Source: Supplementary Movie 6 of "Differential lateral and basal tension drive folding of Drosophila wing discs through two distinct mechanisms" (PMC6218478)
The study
The authors culture and film larval Drosophila wing imaginal discs, cut cell edges with a laser and run a 3D vertex model, to ask which forces form two neighbouring folds: hinge-hinge (H/H) and hinge-pouch (H/P).

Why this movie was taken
It follows F-actin and cell shape in fold cells of cultured discs expressing Utr-GFP (white), an F-actin marker. Panel a: cross-section (Y-Z) of H/P fold cells, probably from a disc mounted on its side and imaged every 10 s. Panel b: H/P fold region, with an XY "middle layer" about 13 µm below the apical surface (top) and a cross-section (bottom). Panel c: same two views, with H/H fold cells on the left and H/P on the right. By the paper's convention, apical is up in cross-sections. Stacks for F-actin were taken every 17–22 s. Panel b's clock runs 0 to 4743 s; panels a and c are black by the last frame, and the panels' clocks may differ. Scale bars 10 µm.

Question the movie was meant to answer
How do F-actin and cell shape behave over time in H/P fold cells, and how do H/H fold cells compare?

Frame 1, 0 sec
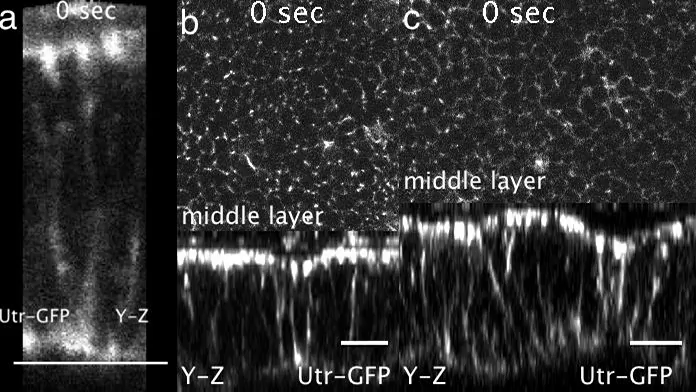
The wing disc epithelium is a single sheet of tall, thin columnar cells, held together by adherens junctions near the apical surface and resting basally on extracellular matrix. Cortical F-actin, here bound by Utr-GFP, lets myosin II put each cell face under tension, and the sheet's shape depends on the balance among apical, lateral and basal tension. A fold can start if lateral faces contract and shorten the cells, or if basal tension drops so that cells widen basally. The title's "lateral and basal" points to these two routes, and the movie asks whether lateral F-actin behaves differently in H/P and H/H cells.

At time zero, the H/P cells have already begun to indent: their apical F-actin lies about 2 µm below its flanks in panel b and roughly 4–5 µm below them in panel c. The H/H position is hardly a fold yet, about a micrometre or less below the cells on its outer side. Thinner strands of F-actin run along the lateral cortices, and panel a also shows a strong basal pool. Beneath the H/P dips several lateral strands are already bright, though H/H cells have some too. In the middle layer, F-actin outlines cells unevenly, concentrating in spots probably at cell vertices. Utr-GFP reports filament abundance, not tension, and one frame cannot show whether these accumulations are stable or transient.

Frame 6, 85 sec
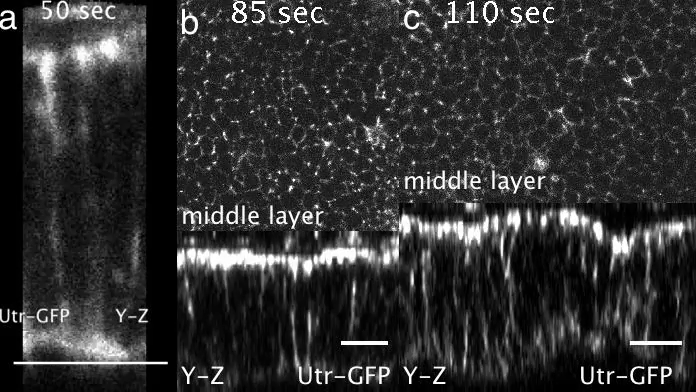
The lateral F-actin is dynamic: cells gain and lose filaments along their lateral faces within tens of seconds, while the apical band stays bright. This answers the open question from time zero, since many of those accumulations were transient. In panel a, one H/P cell edge gains F-actin just below the apical surface by 50 s while its more basal stretch dims, and the neighbouring strand holds. The apex of the loaded edge starts to sink, by about half a micrometre, more than its neighbours do, a first hint that the pulse shortens the cell. In panel c, the strong strands beneath the H/P dip fade over about a minute and a fainter one shows beside them; the dip keeps its depth. Panel b's H/P dip becomes shallower, from about 2 to 1.5 µm. H/H strands also change, so fluctuation alone does not separate the folds.

Strands could be slipping out of the thin section, but edges and vertices in the middle layer also brighten and fade while the cell pattern holds, favouring local assembly and disassembly. Probably these are brief pulses of cortical actin, perhaps with myosin II, which is not labelled here.

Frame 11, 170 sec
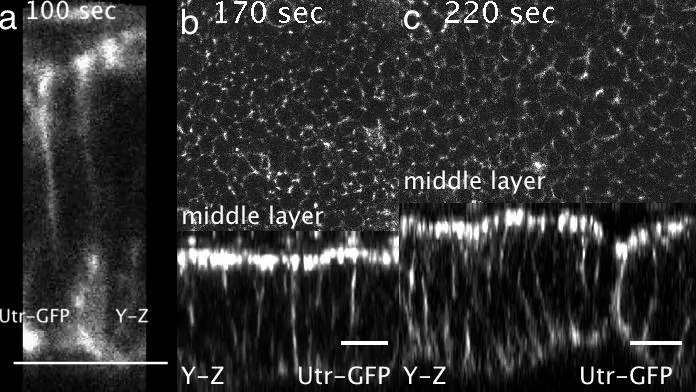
H/P cells are now building F-actin along much more of their lateral faces, and one edge visibly shortens from its apical side. In panel a, F-actin that was concentrated just below the apical surface extends basally as a thin streak over about 50 s while its apical part dims. The apex of that edge sinks by about a micrometre more than its neighbour's while the basal end hardly moves. The next edge then brightens, and by 90–100 s the basal pool also reaches up into the sheet, with the basal cortex just starting to lift. The spreading could be cortical flow or a travelling wave of assembly; Utr-GFP cannot separate them.

Beneath the H/P dip in panel c, two strands strengthen by 154 s, then give way by 198 s to one thick strand running nearly from apex to base. The apical foci above it draw together and the dip narrows and sinks by about half a micrometre, as expected if a lateral cable were pulling the apex down. That remains a guess without myosin or recoil data, and the strands may partly have moved into section. H/H strands keep fluctuating without such a cable, and panel b's dip shallows further, to about 1 µm.

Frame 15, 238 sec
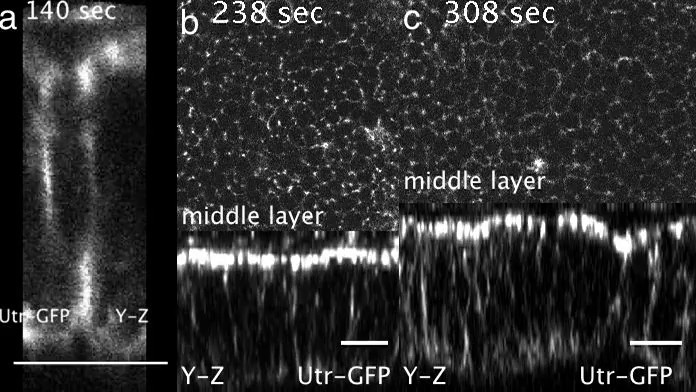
H/P cells assemble lateral F-actin in pulses, and here a basal pulse goes with clear, rapid shortening of a cell edge. In panel a, the diffuse basal F-actin condenses between 110 and 140 s into a compact streak along the basal third of one lateral edge, spreading toward the apex. The basal cortex beneath it rises by more than a micrometre over these 30 s, leaving a notch, while the apex of the same edge sinks. The two ends approach each other, so the edge is already some 3 µm shorter than at the start, about twice the change at the far edge; drift of the whole sheet cannot do this, though a tilting section could add to it. Probably cortical filaments are gathering into a contractile bundle. The neighbouring edge keeps its mid-lateral F-actin while its apical part fades.

In panel c, the thick H/P cable holds until about 242 s, when the dip is deepest, thins by 264 s and is faint by 308 s, so it lasted roughly one to two minutes. As it fades the dip becomes shallower by 1–2 µm, so the indentation follows the cable and partly recoils. Strands between the two folds also brighten around 264 s and then fade, so strong pulses are not exclusive to H/P cells. Panel b's fold barely changes.

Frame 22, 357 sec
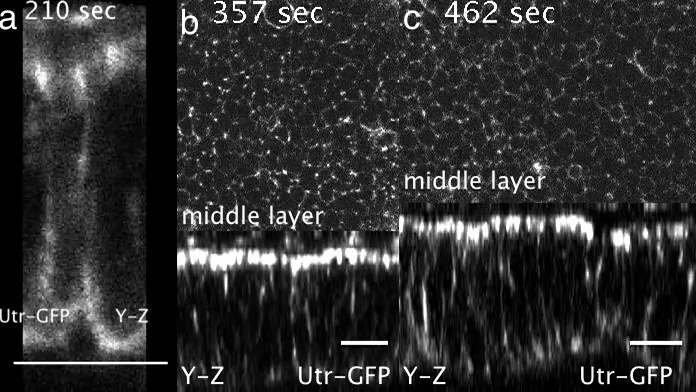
H/P cells move F-actin along their lateral faces and let it disperse, and one cell edge is now held strongly shortened. In panel a, the mid-lateral accumulation slides basally at about 0.08 µm/s between 140 and 200 s, becomes most compact around 180–190 s, then lengthens and dims by 210 s. This is the reverse of the spread from the basal pool on the neighbouring edge, so pulses have no fixed direction. Cortical flow or a travelling assembly wave could explain it.

The neighbour's basal bundle breaks up by 160–180 s, but the basal notch beneath it keeps rising until about 170 s, to about 2.5 µm above its starting level and nearly 2 µm above the adjoining basal surface, and stays there. With the apex lowered too, this edge is about a fifth shorter than at the start. Peak shortening thus follows the build-up of the bundle, as expected if it pulls both ends together, although falling basal tension or a section shift could contribute.

In panel c, the H/P dip goes on flattening, losing up to a further micrometre now that the cable is gone, while new strands brighten on its flank around 418–440 s and the adjoining apical band breaks into a steep step. A long strand also brightens about 9 µm from the H/H dip on its outer side, not beneath it. Panel b's fold barely changes.

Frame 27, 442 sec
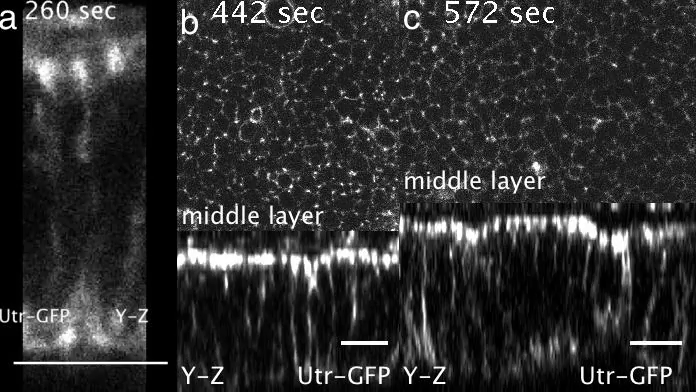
H/P cells fire another round of lateral F-actin pulses, neighbouring faces take turns, and the edge that had shortened in panel a lengthens again. There a bundle re-forms above the basal notch at 220–240 s, then disperses, and as it goes the notch relaxes: the basal cortex falls back by about 2 µm between 230 and 260 s while the apex begins to rise. Shortening is therefore transient, an elastic-looking recovery once the bundle is lost.

In panel c, diffuse basal F-actin beneath the dip gathers by 506 s into a strand, which strengthens by 528 s and shortens to a compact basal focus at 550 s. By 572 s it has dispersed, while a face beside it has a bright strand just under the apical band. Such relays could keep average lateral tension high although each bundle lasts under a minute or so. The dip does not deepen.

Panel b's H/P cells now show a local change: lateral strands strengthen from about 391 s, and by 442 s apical F-actin extends basally in a V above them. This may be early apical indentation, or just F-actin added to subapical faces. In the middle layer, one cell gains F-actin around its whole perimeter from 408 s. The long strand on the outer side of the H/H dip persists.

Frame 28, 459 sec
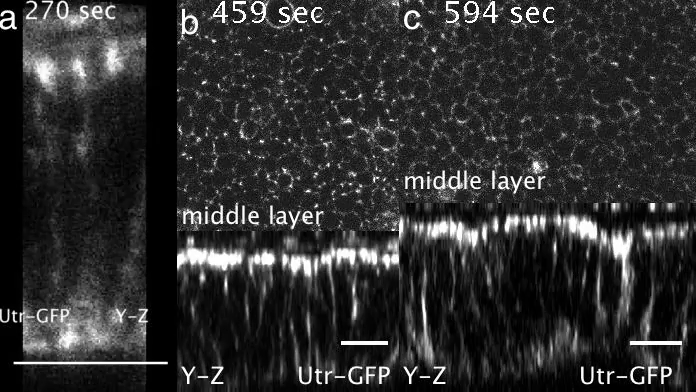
H/P cells extend a lateral F-actin bundle basally, and this time neighbouring faces are loaded together rather than strictly taking turns. In panel c, the paired strands just under the dip at 572 s become, by 594 s, one broader strand reaching well down the sheet, while faces on both sides also carry long strands. The apical F-actin above narrows into a funnel continuous with the strand, and its lowest point sits nearly a micrometre deeper. That fits a cable pulling on the apex, but F-actin added just below the junctions would look similar. The long strand on the outer side of the H/H dip persists without a funnel, but it lies about 9 µm from the dip itself.

In panel b, the V of apical F-actin is gone within 17 s, so it was probably a transient subapical pulse rather than the start of lasting indentation, as I had suggested. In panel a, the mid-lateral streak shrinks to a weak spot and the basal notch is gone. The edge that had shortened by about a fifth is back to within about a micrometre and a half of its starting length, so its contraction and recovery took under three minutes.

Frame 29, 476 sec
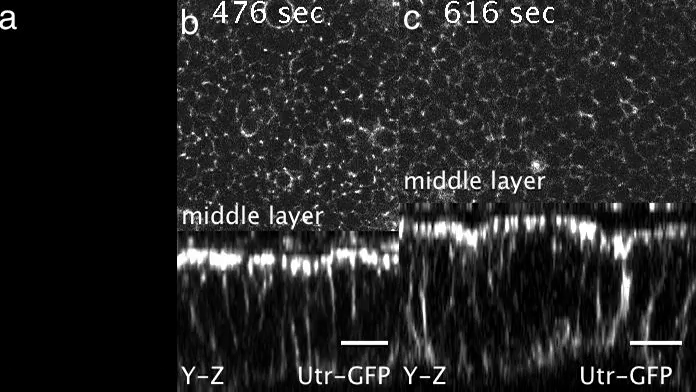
H/P cells shift the F-actin of their lateral cable basally. In panel c, the bundle that was thickest just under the apical funnel at 594 s is by 616 s thin there, but thick from mid-height down, curving toward the basal side. Together with the basal extension seen in the preceding interval, this suggests cortical flow or an assembly wave moving away from the junctions, although a tilted face entering the section could add to it. The cable now spans nearly the whole cell height, which would let it pull apex and base together if myosin II is engaged. The apical tip stays low and pointed but barely sinks in this step, so any further shortening lags behind F-actin build-up.

The long strand on the outer side of the H/H dip also persists, over cells whose apex is not indented, so a long bundle alone does not make a fold. In panel b, lateral strands lengthen without deepening the fold, and the cell ringed by F-actin since 408 s loses some of it. Panel a's recording has ended, with its basal notch already relaxed.

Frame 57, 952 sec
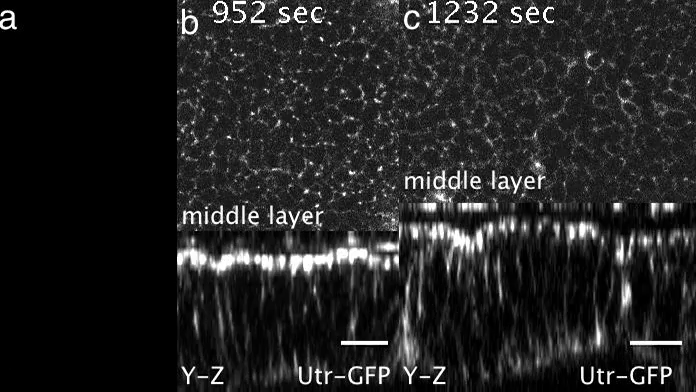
H/P cells go through several more minutes of lateral F-actin pulses, and their apex sinks and recovers with them without consolidating a deeper fold. In panel c, the near full-height cable stays strong to about 726 s, and the dip deepens by almost a micrometre by then. As the cable goes, by 814 s, a flanking face instead has a short bundle just below the junctions, and over the next minutes the dip becomes shallower by about 2 µm. By 1232 s, F-actin is concentrated in a compact mid-lateral patch beneath it, with a basal focus on a nearby face. So the shortening I thought might lag behind the cable did follow, but reversed. Panel b agrees: its H/P apex indents to about 3 µm by 561 s, then flattens to less than 1 µm by 952 s.

H/H cells behave differently. Their apical dip, a barely visible step at the start, has become a distinct, pointed notch about 2 µm below the cells on its outer side, while F-actin beneath it changes little. This slow, steady sinking without strong lateral pulses fits a route other than lateral contraction, such as falling basal tension, though nothing here reports tension.

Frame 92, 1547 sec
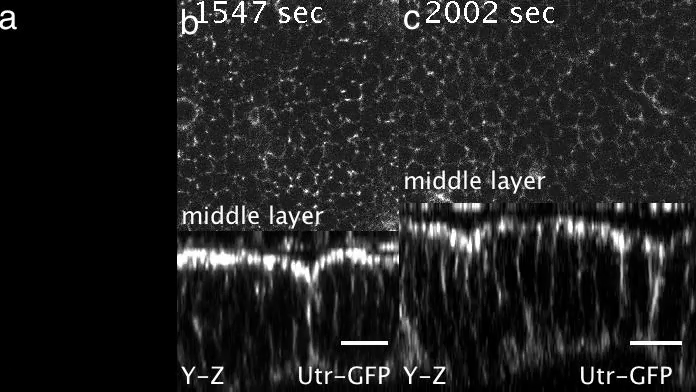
H/P cells now indent their apices repeatedly at one site, with lateral F-actin bundles beneath. In panel b, an apical dip with a strand below it appears at 1054 s, relaxes partly by 1156 s, and deepens at 1258 s with paired strands and a break in the apical band. It is shallower at 1343–1445 s, then becomes a pointed V about 3 µm deep at 1547 s, continuous with a strand running far basally. So the flattening at 952 s was a pause rather than a failure: pulses at this site may be ratcheting the fold, although sustained deepening is not yet shown.

Panel c's H/P cells make a larger excursion. At 1496 s the apical band breaks above a gap flanked by a thick, nearly full-height bundle; by 1628 s a shallow dip is back. Probably the bundle briefly pulled the apex down, but a rounding mitotic cell or a section shift could also open such a gap. Two long bundles stand there by 2002 s. The H/H dip keeps its new depth of 2–2.5 µm and shows no comparable excursion.

At the edge of panel b's middle layer, one cell has kept a smooth F-actin ring over 6 µm across since about 1000 s, far longer than any lateral pulse. Probably it has rounded up for mitosis.

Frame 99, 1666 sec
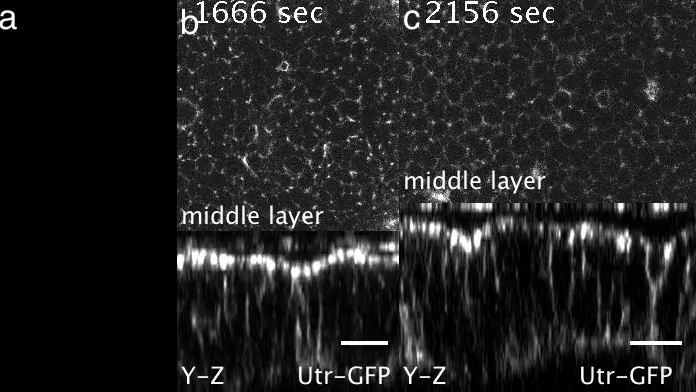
H/P cells at panel b's indentation give up the pointed V and share the dip among several cells. By 1598 s the single strand beneath the V has weakened, and from 1632 s paired strands run basally beneath a broader, shallower floor. So the V was another reversible excursion. Lateral F-actin now engages neighbouring faces, which could recruit more cells into the fold, but no net deepening is shown.

In panel c, one H/P bundle opens into a Y: from about 2068 s its upper part separates into two faces around an F-actin-poor space that narrows to a basal stalk, clear by 2112–2156 s. A compact F-actin patch appears in the middle layer near the same position, perhaps that narrowing. This is probably a cell rounding apically, as mitotic wing disc cells do while keeping a thin basal process, though without a DNA or spindle marker, neighbouring lateral faces tilting together remain possible. The bundle should therefore not be read simply as a fold-driving cable. The H/H dip barely changes.

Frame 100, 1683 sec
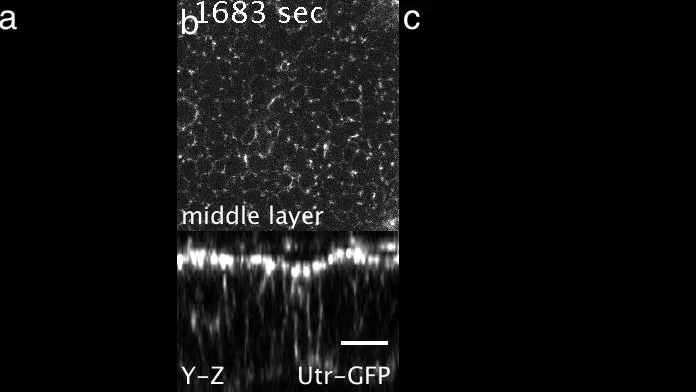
H/P cells keep several neighbouring lateral faces loaded with F-actin beneath the shared dip, while individual bundles turn over. In panel b, the paired strands under the dip now look thinner and more separate, about three reaching toward the basal side. The dip's floor stays at about the same depth. The apical F-actin on one flank sits slightly lower above a short strand, perhaps a neighbouring cell being drawn in, but one 17 s step could be flicker.

In the middle layer, a small F-actin ring and one strong edge have faded to spots, while curved edges brighten around a few elongated cells nearby. The wider cell pattern holds, so this is probably local cortical assembly and disassembly.

Panel c's recording has ended at about 2156 s, so this movie can no longer compare H/H with H/P cells. Up to then the two differed: lateral F-actin beneath the H/P dip fluctuated about three to four times as strongly as beneath the H/H dip, and the H/P apex moved up and down by micrometres, whereas the H/H dip deepened slowly by one to two micrometres. Whether the Y-shaped H/P cell was rounding for mitosis remains unresolved.

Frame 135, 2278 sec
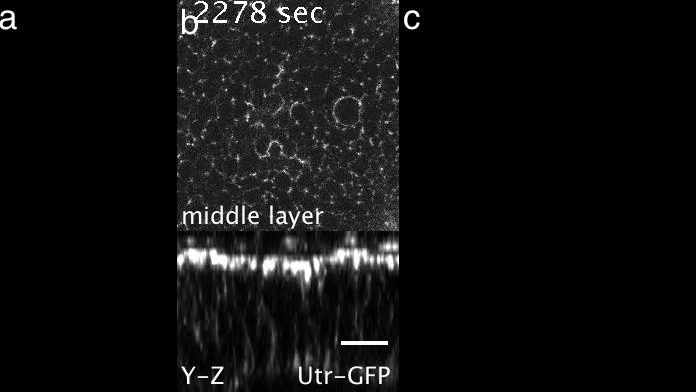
H/P cells go through one more large excursion and then relax, leaving the fold no deeper. The apical band opens at 1785 s beside a thick basal bundle, closes by 1887 s, and reopens more widely at 1972 s, with its rims bent down and a bright F-actin focus partway down the lateral face. By 2074 s the gap has nearly closed and the bundles have faded. At 2278 s only short subapical F-actin remains beneath a shallow dip, so the ratcheting I suggested is not supported so far.

The round cell at the edge of the middle layer now appears to divide. Its F-actin ring elongates at about 1734 s, is indented at one side by 1768–1785 s, and by 1819–1887 s has resolved into a ring of about 5 µm with a second outline below it, partly outside the field. That sequence fits cytokinesis, so the long-lived ring was very probably a mitotic cell.

Another cell, about 9 µm to one side of the dip, changes from a faint polygon to a smooth F-actin ring, clear from 1887 s and about 6 µm wide by 2278 s. It is probably also rounding for mitosis, its stiffened cortex pushing neighbours aside. Neither cell lies at the dip, so these two do not explain the apical gaps.

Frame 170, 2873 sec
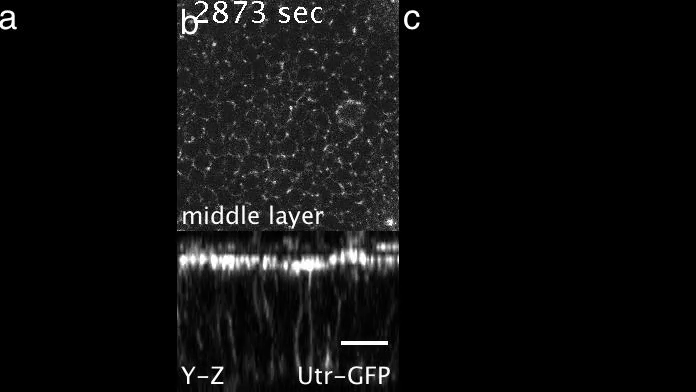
H/P cells run one more strong round of lateral F-actin assembly, then quieten with no deepening of the fold. At 2380 s two long bundles stand beneath the shared dip, one below a break in the apical band. By 2482 s neighbouring faces near the dip's centre carry bundles reaching far basally. At 2584 s these persist mainly basally, and only a brief V at 2669 s and thin, long strands by 2873 s follow. The apical band is then flatter, with one flank nearly level with the floor, so any pull was again reversible, unless the section shifted.

The middle-layer edges that brightened to 2482 s also fade, leaving cell outlines more even. The round cell outlasts these pulses: its smooth ring turns speckled from 2584 s and is faint by 2873 s, with F-actin spots inside. Probably the plane now grazes its cortex as it moves apically, or its cortex is disassembling. No cleavage is visible, so mitosis remains unproven.

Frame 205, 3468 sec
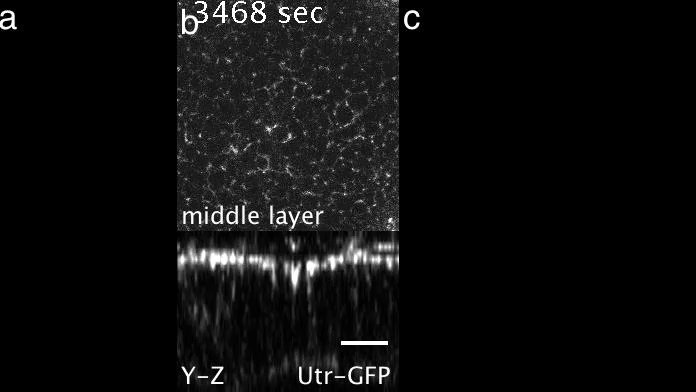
H/P cells make their deepest indentation in this panel, and the dip then outlasts the bundles beneath it. Long bundles return by 2975 s as the flat apical band bends down, and around 3077 s the band opens above several thick lateral bundles while the floor reaches 3–4 µm. By 3162 s these bundles have largely gone, yet a smooth, broad dip of about 3 µm remains. One face then builds a nearly full-height cable at 3264 s, which shrinks to a subapical stub by 3366 s without the dip flattening. At 3468 s a short, V-shaped F-actin accumulation sits at the bottom of a dip about 2.5 µm deep. This revives the ratchet idea I had set aside, though passive relaxation may simply be slow. Diffuse basal F-actin beneath the dip could mean the cells are shortening, but the basal surface is not clearly traceable.

In the middle layer, the round cell divides. Its speckled disc elongates from about 2990 s, and by 3040–3110 s it is two speckled lobes joined at a narrow, F-actin-bright waist, as expected for a cytokinetic ring. The lobes then fade, and ordinary cell outlines remain by 3468 s. The earlier ring was therefore mitotic rounding, although DNA is not labelled.

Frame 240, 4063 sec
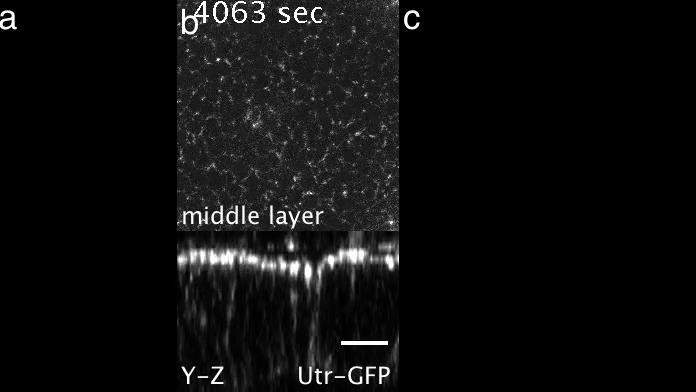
H/P cells now keep their apical indentation through a full cycle of lateral F-actin loss and renewal, which strengthens the case that this dip lasts. The short V of F-actin gives way by 3570 s to a bundle concentrated basally, and at 3672 s the dip is at its shallowest, but not flat. Three or so long lateral bundles stand beneath it at 3774 s, and by 3859 s the floor is broader, with a small break in the apical band. Most bundles have faded by 3961 s, yet the dip stays smooth and about 2–2.5 µm deep. By 4063 s, paired, nearly full-height bundles converge under its lowest point, and one flank is steeper than the other.

Probably repeated pulses on different faces keep average lateral tension high while the cells slowly remodel. Lower basal tension could also hold the dip, but the basal surface is not traceable. Depth gains little, so this is holding more than ratcheting. In the middle layer, partial F-actin rings around single cells at 3774–3859 s fade within minutes.

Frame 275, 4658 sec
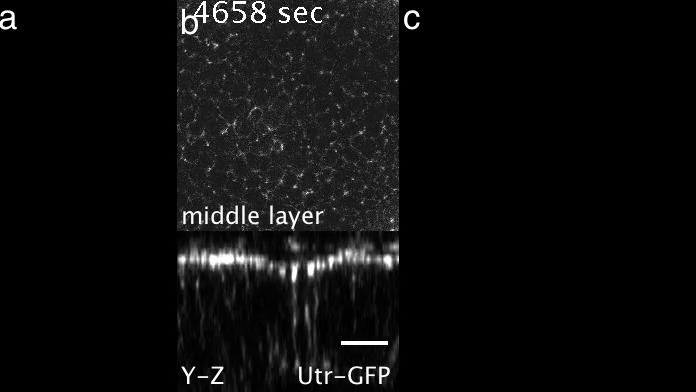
H/P cells hold their apical indentation through another cycle of lateral F-actin turnover, but its depth follows the bundles and shows no net gain. At 4165 s the paired bundles have given way to one sharp V about 3 µm deep, with thick subapical F-actin continuous with a thin strand running far basally. By 4267 s only a short stub remains and the dip is shallower. It stays about 1.5–2 µm deep from 4352 s, broadening as several neighbouring faces gain short subapical F-actin at 4454 s and longer strands at 4556 s. By 4658 s two or three long bundles stand under a more symmetric dip about 2 µm deep. Load therefore keeps passing between one face and several, which probably maintains average lateral tension, although F-actin alone cannot show force.

In the middle layer, F-actin lines up along roughly 10 µm of adjoining cell edges at 4165 s and is gone by 4267 s. Neighbouring cells may briefly pulse together, but such coordination does not last. Small rings around single cells, one at 4556 s, also come and go.

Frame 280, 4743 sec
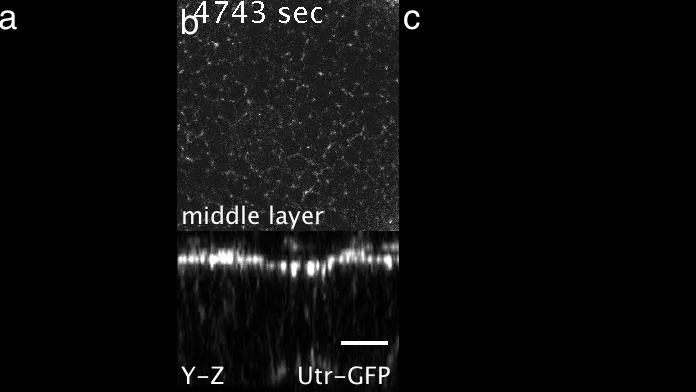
H/P cells end the recording by dismantling their lateral F-actin bundles while keeping the apical dip. The two main strands fade from the apical side first: by 4692 s they are weak just below the apical band but persist basally. At 4709 s a neighbouring face carries a strand on the flank. By 4743 s only faint lateral F-actin and a diffuse basal pool remain, yet the floor is still about 2 µm deep and a little broader. Loss starting apically could be basal flow or staggered disassembly. In the middle layer, a compact F-actin spot at 4709 s soon fades.

The dip thus outlasts individual bundles by at least tens of seconds, fitting time-averaged lateral tension with slow remodelling, though reduced basal tension could contribute. It is no deeper than at the start. H/P cells have shown strong lateral F-actin pulses with reversible shortening, seen directly in panel a, and apical indentations that come and go. H/H cells fluctuated much less while their dip slowly deepened. That contrast fits two mechanisms, but tension itself is measured only by the study's laser cuts and model.

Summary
The wing disc is a sheet of tall columnar cells whose shape depends on the balance of apical, lateral and basal tension. H/P cells repeatedly assembled and dismantled F-actin along their lateral faces, usually within tens of seconds to two minutes, while apical F-actin stayed dense. Bundles moved along the cell height (panel a, 50–210 s; panel c, 594–616 s) and passed between neighbouring faces. Shape followed: in panel a one edge lost about a fifth of its length by 170 s, apex sinking and base rising, and had nearly recovered by 270 s. In panel c the dip deepened with a cable to 242 s and shallowed by 1–2 µm as it faded. Panel b's dip moved between about 1 and 3–4 µm, deepest near 3080 s, but ended near 2 µm, as at 0 s; bleaching may have added to the final loss of lateral signal. H/H cells instead turned a barely visible step into a notch 2–2.5 µm deep, mostly between about 550 and 1300 s. Probably pulses sustain average lateral tension in H/P cells, but neither myosin nor force was measured.

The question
The movie largely answers it for F-actin and shape. H/P cells show strong, pulsatile lateral F-actin with transient cell shortening (panel a, 0–270 s) and reversible apical indentation (panel c, 154–440 s; panel b, 1547 s and about 3080 s). In panel a F-actin gain leads or coincides with shortening; in panel b lateral F-actin and dip depth rise together only weakly (correlation about 0.26), with no clear delay. H/H cells fluctuate too, but three to four times less beneath their dip, which deepens slowly without excursions until panel c ends near 2156 s. The long bright strand near H/H lies about 9 µm outside the dip. Lasting H/P deepening is not shown. These are single discs and thin sections, and the inferred difference, raised lateral tension in H/P and reduced basal tension in H/H, needs the laser cuts and model.

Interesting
1. Lateral F-actin travels basally on some faces, at about 0.08 µm/s in panel a (140–200 s), and apically on a neighbour (100–150 s). This could be cortical flow or an assembly wave. The redistribution is fairly certain, its mechanism is not. Sparse actin speckles or photoconverted actin, imaged with myosin II, would separate them.

2. An H/P basal surface notched inward by about 2.5 µm beneath a lateral bundle (panel a, 100–170 s) and relaxed by 260–270 s, so bundles may pull on the base as well as the apex. Confidence is moderate: the two ends moved toward each other, which drift cannot cause, but this is one site and the section could have tilted. Labelling basal membrane and matrix, then cutting the bundle, would test whether the notch relaxes.

3. Two middle-layer cells in panel b formed long-lived F-actin rings and then pinched in two (about 1734–1819 s at the field edge; about 2990–3110 s for the other), so both very probably divided. At least the second lay about 9 µm from the dip, so these divisions do not explain it. An H/P bundle that opened into a Y (panel c, 2068–2156 s) may be another rounding cell, but that is unproven. Histone-RFP imaging would test it.

